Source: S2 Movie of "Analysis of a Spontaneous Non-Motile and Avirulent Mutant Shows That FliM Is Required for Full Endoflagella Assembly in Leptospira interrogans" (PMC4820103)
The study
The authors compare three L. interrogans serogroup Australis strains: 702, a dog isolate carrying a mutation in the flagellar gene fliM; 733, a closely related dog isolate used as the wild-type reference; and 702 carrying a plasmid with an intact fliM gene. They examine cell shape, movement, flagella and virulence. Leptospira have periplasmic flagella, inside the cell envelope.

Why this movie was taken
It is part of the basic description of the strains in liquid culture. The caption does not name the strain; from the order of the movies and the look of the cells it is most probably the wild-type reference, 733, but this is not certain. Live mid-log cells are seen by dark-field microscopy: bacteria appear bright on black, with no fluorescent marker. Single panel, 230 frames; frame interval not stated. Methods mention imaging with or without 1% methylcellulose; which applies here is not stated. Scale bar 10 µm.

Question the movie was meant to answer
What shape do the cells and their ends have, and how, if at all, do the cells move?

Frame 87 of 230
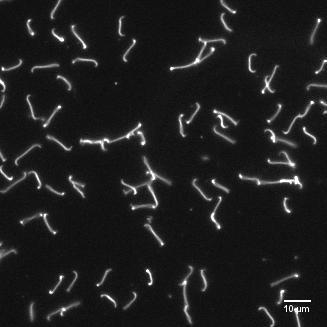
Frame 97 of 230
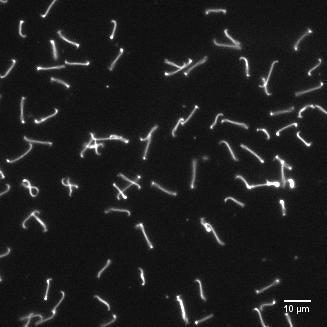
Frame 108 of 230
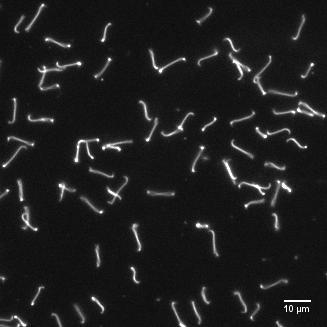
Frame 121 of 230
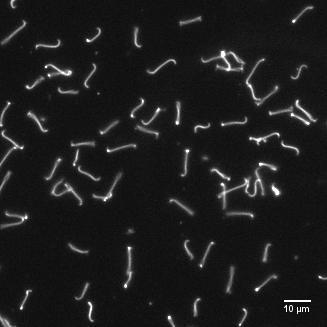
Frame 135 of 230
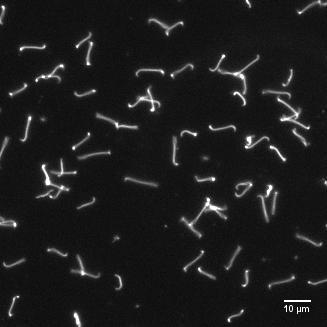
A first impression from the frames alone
Side-by-side bodies look beaded, as if two cells may be wound around each other. Seen: several aligned pairs or chains are not evenly bright but carry a row of bright nodes along their length, clearest at frames 92, 169-171 and 184-190. Single cells have smooth bodies with knobs only at the poles. Established: the helical cell body rolls as the periplasmic motors turn. Inference: two rolling bodies in contact could twist around each other, each node being a crossing. Unwinding would then have to precede release, which would join sliding, shortening and delayed separation in one mechanism. Stacked poles from three or more cells, or compression, could also make nodes.

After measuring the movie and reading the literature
Paired swimming Leptospira sometimes show rows of beads
When two swimming Leptospira lie side by side, the doubled stretch sometimes shows a row of bright dots about 2 µm apart, but whether the cells really wind round each other or the dots are an optical effect of two corkscrew bodies in contact cannot be told from these movies.

The decisive test of winding came out against it as the only cause, and the tests of depth, handedness and unwinding could not be made. What survives is a bead pattern of uncertain origin.

Leptospira are fine corkscrews that roll as their internal flagella turn (established). The first reader saw beads along pairs in S2 and suggested winding. Of the three places named, one passed a strict test for regular nodes, the upper-right rod, and in only two frames. The upper-left pair is the most suggestive by eye: after being apart at 161-164 it touches at one end, closes through a fork and becomes a beaded rod, but its peaks are saturated. The right-hand chain holds several cells, with stacked poles. Overall, 4 of 211 S2 pair detections had three or more regular nodes (1.9%), against 1.2% in artificial overlaps of single cells.

S3, the complemented strain, is clearer: 8 of 103 pair detections (7.8%, several from the same pairs) against 0.8% in overlaps. Three events found by eye carry rows of four to six nodes within the doubled stretch, more than the poles of two cells allow. Median spacing is 1.94 µm over 35 hand-picked intervals. No single-cell detection had four regular nodes (0 of 11,263). In the non-motile S1, 0 of 5 pair detections passed, too few to conclude that motors are needed. A whole-frame scan was no use: it found more chains in summed unrelated frames than in the movies.

Are nodes crossings? Forks and open lenses in a few frames say that some are, though one lens in S1 formed passively. Most beaded S3 rods are narrower at nodes, but single cells show a weaker form of this. Light simply added along a wound pair should keep integrated brightness constant; the simulation gives 1.00 where 0.69 is observed, and cannot reach the observed peak contrast (0.56) even at 1.2 µm separation. An optical interaction between corkscrew bodies in contact is therefore likely (inference), with or without winding. Full rows also come and go within a few frames as cells slide, which gives no support to slow unwinding before release.

The passages I read and Fig 1 do not report this; Figs 2-5 and S1-S8 were not opened. The nearest paper opened, PMC7242426, treats flagella tangling, not cells. I put winding at about 40%, interference alone at 40%, and poles or image artefacts at the rest.

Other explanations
1. Optical interference or moiré between two fine corkscrew bodies lying parallel, without winding (about 40%). For: dark-field light is partly coherent (established); Fig 1A at x200 shows the fine coil of each body; integrated brightness falls between nodes; rows come and go within a few frames. Against: forks and open loops in some events show real crossings; the beat length was not modelled, so this is inference.
2. Stacked poles, or three or more cells (about 15% as the main account overall; the likely account of the S2 86-99 chain). For: bright poles; S2 pairs 1.9% against 1.2% in artificial overlaps. Against: rows of 4-6 nodes in S3 pairs.
3. Saturation, compression, pixel aliasing (about 5%). For: 0.26% of S2 pixels saturated, slightly raised 8-px edges. Against: clear in S3 (0.10% saturated); aliasing should also bead single cells, and 0 of 11,263 S2+S3 single detections had 4 or more regular nodes.
4. One folded cell or a dividing pair: not needed for S2 161-171, where both ends of both bodies are apart at 161-164; not excluded for the loop on a stem at S2 180.

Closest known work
Nearest opened: PMC7242426 (passages), theory of when two helical flagellar filaments intertwine; it says neither experiments nor simulations had reported tangled bundles. Same: two helices side by side that might intertwine. Differs: external flagella of one cell, not two whole cells. Left as new, if real: regular beading of two motile spirochetes in contact; the winding itself is unproven.
PMC4820103 (source, opened in part): same movies; no report found.
PMC8837006 (passages), Leptospira motility review; PMC7434897 (keyword search), Leptospira at a gel border: nothing on wound pairs in what was returned.
PMC11837522 and PMC7293261 (keyword searches), Leptospira biofilms: no relevant passage.
Not opened, abstracts only: PMC7244531, kinesin-14 moves and coils microtubules round each other; PMC11499643, entangled filamentous cyanobacteria.
The search covered titles and abstracts of open papers; older dark-field descriptions of spirochetes could be missed.

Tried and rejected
Whole-frame chain-of-spots scan: not specific; summed-frame null 80/119/37 against real 2/27/18 in S1/S2/S3.
Loose node count: went against the reading in S2 (2 or more nodes in 28% of pairs, 40% of artificial overlaps), in favour in S3 (43% against 22%).
S2 hand profiles: clipped by saturation and irregular.
Tracked S3 rods at 70-78 include a neighbouring cell, so the rods were re-cropped.
The three clearest S3 events were picked by eye; two of them (68-90 and 145-150) contributed no hit to the 8 automated S3 hits.
Simulation of winding: against winding as the only cause; it uses thin lines, incoherent light, 4 µm pitch and no defocus.
Not done: handedness, node motion, interference model, significance test, profile of the aligned S1 pair.

